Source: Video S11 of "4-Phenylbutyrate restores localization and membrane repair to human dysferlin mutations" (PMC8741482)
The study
Dysferlin is a muscle membrane protein involved in membrane repair; its loss causes muscular dystrophy. The authors measure how patient missense mutations affect its plasma membrane localization, and test what small molecules do to localization and membrane repair in cultured myotubes and mouse muscle fibers.

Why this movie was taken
It is one of a set comparing wild-type and mutant fibers, with vehicle or drug. A myofiber from the EDL muscle of an MMex38 mouse (homozygous dysferlin L1360P, equivalent to human L1341P) was kept in culture with 1 mM 4-PBA for 24 h. The bath contains calcium (1 mM) and FM1-43 (green), a normally membrane-impermeant dye whose entry into the fiber is used to assess resealing. A spot on the membrane is irradiated with a 405 nm laser for 5-10 s; the white arrow is taken to mark this site. Single-panel confocal movie, room temperature; imaging starts before wounding, 1.1 s per frame, for about 3 min. No scale bar is given.

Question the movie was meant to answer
After laser wounding of a drug-treated mutant fiber, does dye signal change at or inside the fiber, where, and how does it develop over time?

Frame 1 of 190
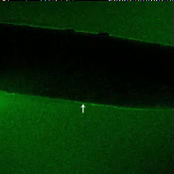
The muscle fiber's sarcolemma is intact before wounding: it keeps FM1-43 out, so the cytoplasm stays dark between two dye-filled stretches of bath. FM1-43 fluoresces weakly in water and far more strongly in lipid, so the thin line along both edges is dye in the outer leaflet of the sarcolemma. Faint haze just inside the arrow-side edge is probably out-of-focus light from the fiber's curved surface rather than a leak. Two small dye-excluding bumps on the opposite edge may be bulging nuclei or attached cells, such as satellite cells.

The laser should tear the membrane at the arrow, letting in calcium and dye. From other work, inflowing calcium recruits dysferlin, annexins and vesicles to patch the hole, usually within tens of seconds. Dye that enters lights up internal membranes, including the sarcoplasmic reticulum, so continued brightening suggests an open hole and a plateau suggests closure.

This fiber carries dysferlin L1360P, a missense protein that probably misfolds and is held back from the surface. 4-PBA, a chemical chaperone, may let more of it reach the sarcolemma. Dysferlin itself is not labelled here, so the movie tests barrier recovery, not its location. At the arrow, the membrane line shows no dye accumulation yet.

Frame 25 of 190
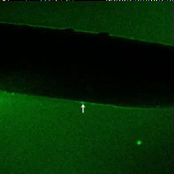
The injured sarcolemma is loading FM1-43 quickly at the arrow, the first sign of the laser injury. The dye starts to build up at about 11 s, is about 1.4 times the starting membrane signal by 14 s, and keeps climbing to about 1.75 times by 26 s, while the membrane on either side does not brighten. Dye is therefore still reaching new lipid at this one spot. It probably marks torn or folded sarcolemma, nearby internal membrane reached through a small hole, or vesicles fusing there in response to calcium entry. FM1-43 alone cannot tell these apart. Local laser-induced fluorescence is also possible, since the movie does not mark when the laser is on.

The cytoplasm beneath the spot stays dark, and the haze along that edge fades slightly rather than spreading, so little dye has reached internal membranes. That fits a small lesion, but the patch is still brightening, so it is too early to call it limited or resealed. Nor can this fiber alone show whether 4-PBA is responsible, since a mild injury would look similar. The rest of the sarcolemma still excludes dye.

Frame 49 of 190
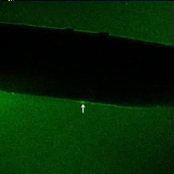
The injured sarcolemma has stopped gaining dye quickly. The FM1-43 patch at the arrow climbs until about 32 s, roughly 20 s after it appeared, then holds nearly level to 53 s. It stays on the membrane line, and the cytoplasm beneath it remains dark. An unrepaired wound behaves differently: in a companion fiber of this study, probably the vehicle-treated mutant by file order, the dye at the wound grows steadily into a bright ball inside the fiber over the same period. The lack of such a zone here argues against a large, open hole.

The wound is probably either very small or already capped by fused vesicles and folded membrane. Such a cap would itself hold dye, because FM1-43 stays in the lipid it can reach, so a lasting patch need not mean a continuing leak. A slow leak confined to the membrane's edge remains possible. The haze inside this edge has faded further, which supports the earlier reading of out-of-focus light rather than leakage.

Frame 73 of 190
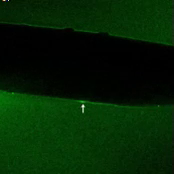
The injured sarcolemma has held nearly steady from about 53 to 79 s. The FM1-43 patch at the arrow remains small and bound to the membrane line, with no brightening clearly beyond frame-to-frame flicker, and the cytoplasm beneath it stays dark. More than a minute after the patch appeared, this near-plateau strengthens the case that dye-accessible lipid has stopped growing, as expected if a cap has closed the lesion or if the laser barely breached the membrane. A leak too slow to register over this interval is still possible.

The fiber also keeps its outline, with no local contraction or bulging at the wound. In muscle generally, a large uncontrolled calcium influx activates the myofilaments and can drive hypercontraction, so its absence fits limited calcium entry. This is only indirect evidence, because calcium is not imaged and mitochondria and the sarcoplasmic reticulum can buffer a modest influx.

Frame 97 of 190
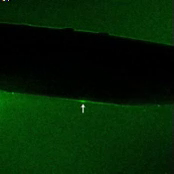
The injured sarcolemma resumes gaining dye-accessible lipid. Between about 79 and 106 s the FM1-43 patch at the arrow grows again: its total signal above the neighbouring membrane rises by about 40%, although its brightest point gains less than 10%, so the gain is mostly extra length along the sarcolemma. The neighbouring membrane line does not brighten with it, so a change of focus is unlikely to explain the whole gain. In cultured human myotubes with intact repair, FM1-43 signal levels off about 80 s after a micrometer-sized laser wound (PMC7409186). Slow growth about 90 s after this patch appeared is therefore not unusual, but it means the earlier plateau was not a final stop.

Two processes could do this. Vesicles or folded membrane may still be joining a repair cap, or dye may be seeping through a tiny residual gap into membrane just beneath the surface. A freely open hole remains unlikely, because the deeper cytoplasm is still dark and the fiber has not contracted at the wound. The barrier is therefore largely holding, though final sealing is not shown.

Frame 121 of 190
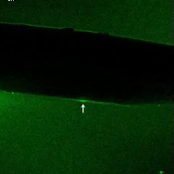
The injured sarcolemma holds its barrier from about 106 to 132 s, with no clear further growth of the wound patch. FM1-43 at the arrow stays about as bright as before. Its tapered ends look slightly longer along the membrane in the latest frame, but this is close to the flicker between frames, and a small shift of the fiber edge could also cause it. The slow gain suggested in the last note has therefore not clearly continued.

If the lengthening is real, its direction is informative: dyed lipid would be spreading within the plane of the sarcolemma, by lateral diffusion or by membrane being drawn toward the lesion, rather than into the fiber. Dye passing through an open hole should instead reach the sarcoplasmic reticulum and T-tubule membranes below, yet the cytoplasm there remains dark about two minutes after the patch appeared. A closed cap or a very shallow injury still fits best, and this fiber alone cannot separate them.

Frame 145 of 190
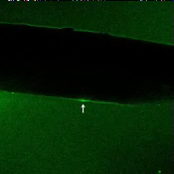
The injured sarcolemma takes up a little more dye from about 132 to 158 s. The FM1-43 patch at the arrow brightens by about 10% and becomes slightly longer along the membrane. The membrane on one side brightens by roughly half as much, so a small focus change may account for part of this, but probably not all. A little more lipid is therefore still being added to the patch, by a growing cap or a slow leak. A very faint glow may lie just inside the membrane beside the patch in the latest frames, but it is close to noise. It could be blur from the bright patch or a trace of dye in membrane just beneath the surface.

Farther along the same edge, away from the wound, the haze looks slightly broader. Because it does not connect to the patch, it more likely reflects a small shift of the fiber's curved surface relative to the focal plane than dye spreading from the injury. The deeper cytoplasm stays dark and the fiber still does not contract at the wound. Nearly two and a half minutes after the patch appeared, any residual leak must be small.

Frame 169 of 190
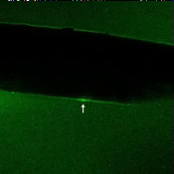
The injured sarcolemma still largely holds its barrier from about 158 to 185 s. The FM1-43 patch at the arrow keeps roughly the same brightness and length. The faint glow just inside it, which was doubtful in the last note, now recurs from frame to frame and looks slightly clearer. A little dye may therefore have reached membrane just beneath the lesion, such as a thickening repair cap or nearby internal membranes.

Blur is a strong alternative, because the arrow-side edge has also shifted very slightly inward and the haze away from the wound has broadened further. Those changes together fit a small movement of the curved fiber through the focal plane, and the distant haze still does not spread from the patch. The deeper cytoplasm stays dark almost three minutes after the patch appeared, so any continuing entry is slow and local. Complete sealing remains unproven.

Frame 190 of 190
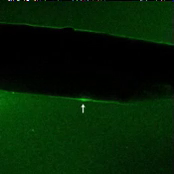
The injured sarcolemma ends the movie with its barrier largely intact. From about 185 to 208 s the FM1-43 patch at the arrow stays focal and changes little beyond flicker. The faint glow just inside it persists without advancing, and the deeper cytoplasm is still dark more than three minutes after the patch appeared. Dye entry has therefore remained confined to membrane at or just beneath the lesion, as expected for a capped wound or a shallow injury.

Farther along this edge, the haze away from the wound now shows a faint curved outline, still separate from the patch. It is probably a surface fold, nucleus or attached cell coming into focus as the fiber shifts slightly, though dye uptake there cannot be excluded.

Overall, this drug-treated mutant fiber limits dye entry well. Whether 4-PBA brought enough dysferlin to the surface to achieve this requires comparison with vehicle-treated mutant fibers given the same injury.

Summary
The sarcolemma keeps FM1-43 out of the muscle fiber, and the dye brightens in any lipid it reaches, so an open wound should progressively light internal membranes. Before wounding, the fiber interior is dark and dye lines its surface. A focal patch appears at the arrow from about 11 s, probably marking laser-damaged membrane. It brightens quickly until about 32 s, to nearly twice the starting membrane signal, then holds nearly level to about 79 s. It grows again, mostly in length, from about 79 to 106 s, holds to about 132 s, brightens by a further 10% or so to 158 s, and then changes little to the end. The membrane beside it stays nearly constant throughout. A faint glow just inside the patch is doubtful at 158 s and recurs by 185 s, but the deep cytoplasm remains dark to 208 s. Vesicles and folded membrane have probably capped the lesion, as known from other work, or the injury was shallow. Neither dysferlin nor calcium is imaged, so the repair machinery and any 4-PBA effect are inferred.

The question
Yes: FM1-43 signal changes at the wound, and it stays almost entirely at the sarcolemma. No patch is present in frame 1; it is bright by frame 25, level in frames 49 and 73, and fuller in frames 97 and 145. Frame 190 shows the bright patch with a faint halo just inside, beneath which the cytoplasm is dark. Dye therefore rises fast for about 20 s and then in small, local steps, without a widening internal zone. In a companion fiber, probably the vehicle-treated mutant by file order, the wound instead fills a bright ball that is still growing at the end; its strongly lit area increases about 17-fold from frame 25, against about 5-fold from a much smaller patch here. Another companion, probably wild-type by the same inference, keeps a thin streak on the membrane like this one. That contrast fits better barrier recovery here, but it is one fiber of each kind and the injuries may differ. Resealing is answered only partly: in human myotubes short of annexin A6, a weak continuous FM1-43 rise was classed as undetermined (PMC7409186), and the late gain here leaves a small leak, continuing cap assembly or focus change possible.

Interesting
1. The dyed patch roughly doubles in length along the sarcolemma between 26 and 208 s, while its inward depth changes much less. Lipid may be spreading laterally or being drawn into a cap. Moderate confidence in the pattern, low in the cause. Test with z-stacks, labelled annexin or dysferlin, and a second impermeant dye that does not bind lipid.

2. The wounded edge moves inward by about 5% of the fiber's width at the arrow and by more than twice that farther away, where the crisp membrane line gives way to haze and a faint curved outline by frame 190. The opposite edge barely moves. The fiber may be rolling, drifting or slowly contracting, or a fold, nucleus or attached cell may be coming into focus. A similar haze and curved outline form away from the wound in the unrepaired companion fiber, so a slow shape change after wounding deserves as much weight as drift. Test with volume imaging, a nuclear stain, unwounded controls and a contraction blocker.

3. One of two dye-excluding bumps on the opposite, unwounded edge gradually flattens and is nearly gone by frame 190, while the other persists. A nucleus or satellite cell may be leaving focus, or an attached cell may be moving or changing shape. Confident in the flattening, unsure of identity. Test with Pax7 and nuclear labels, with and without wounding.

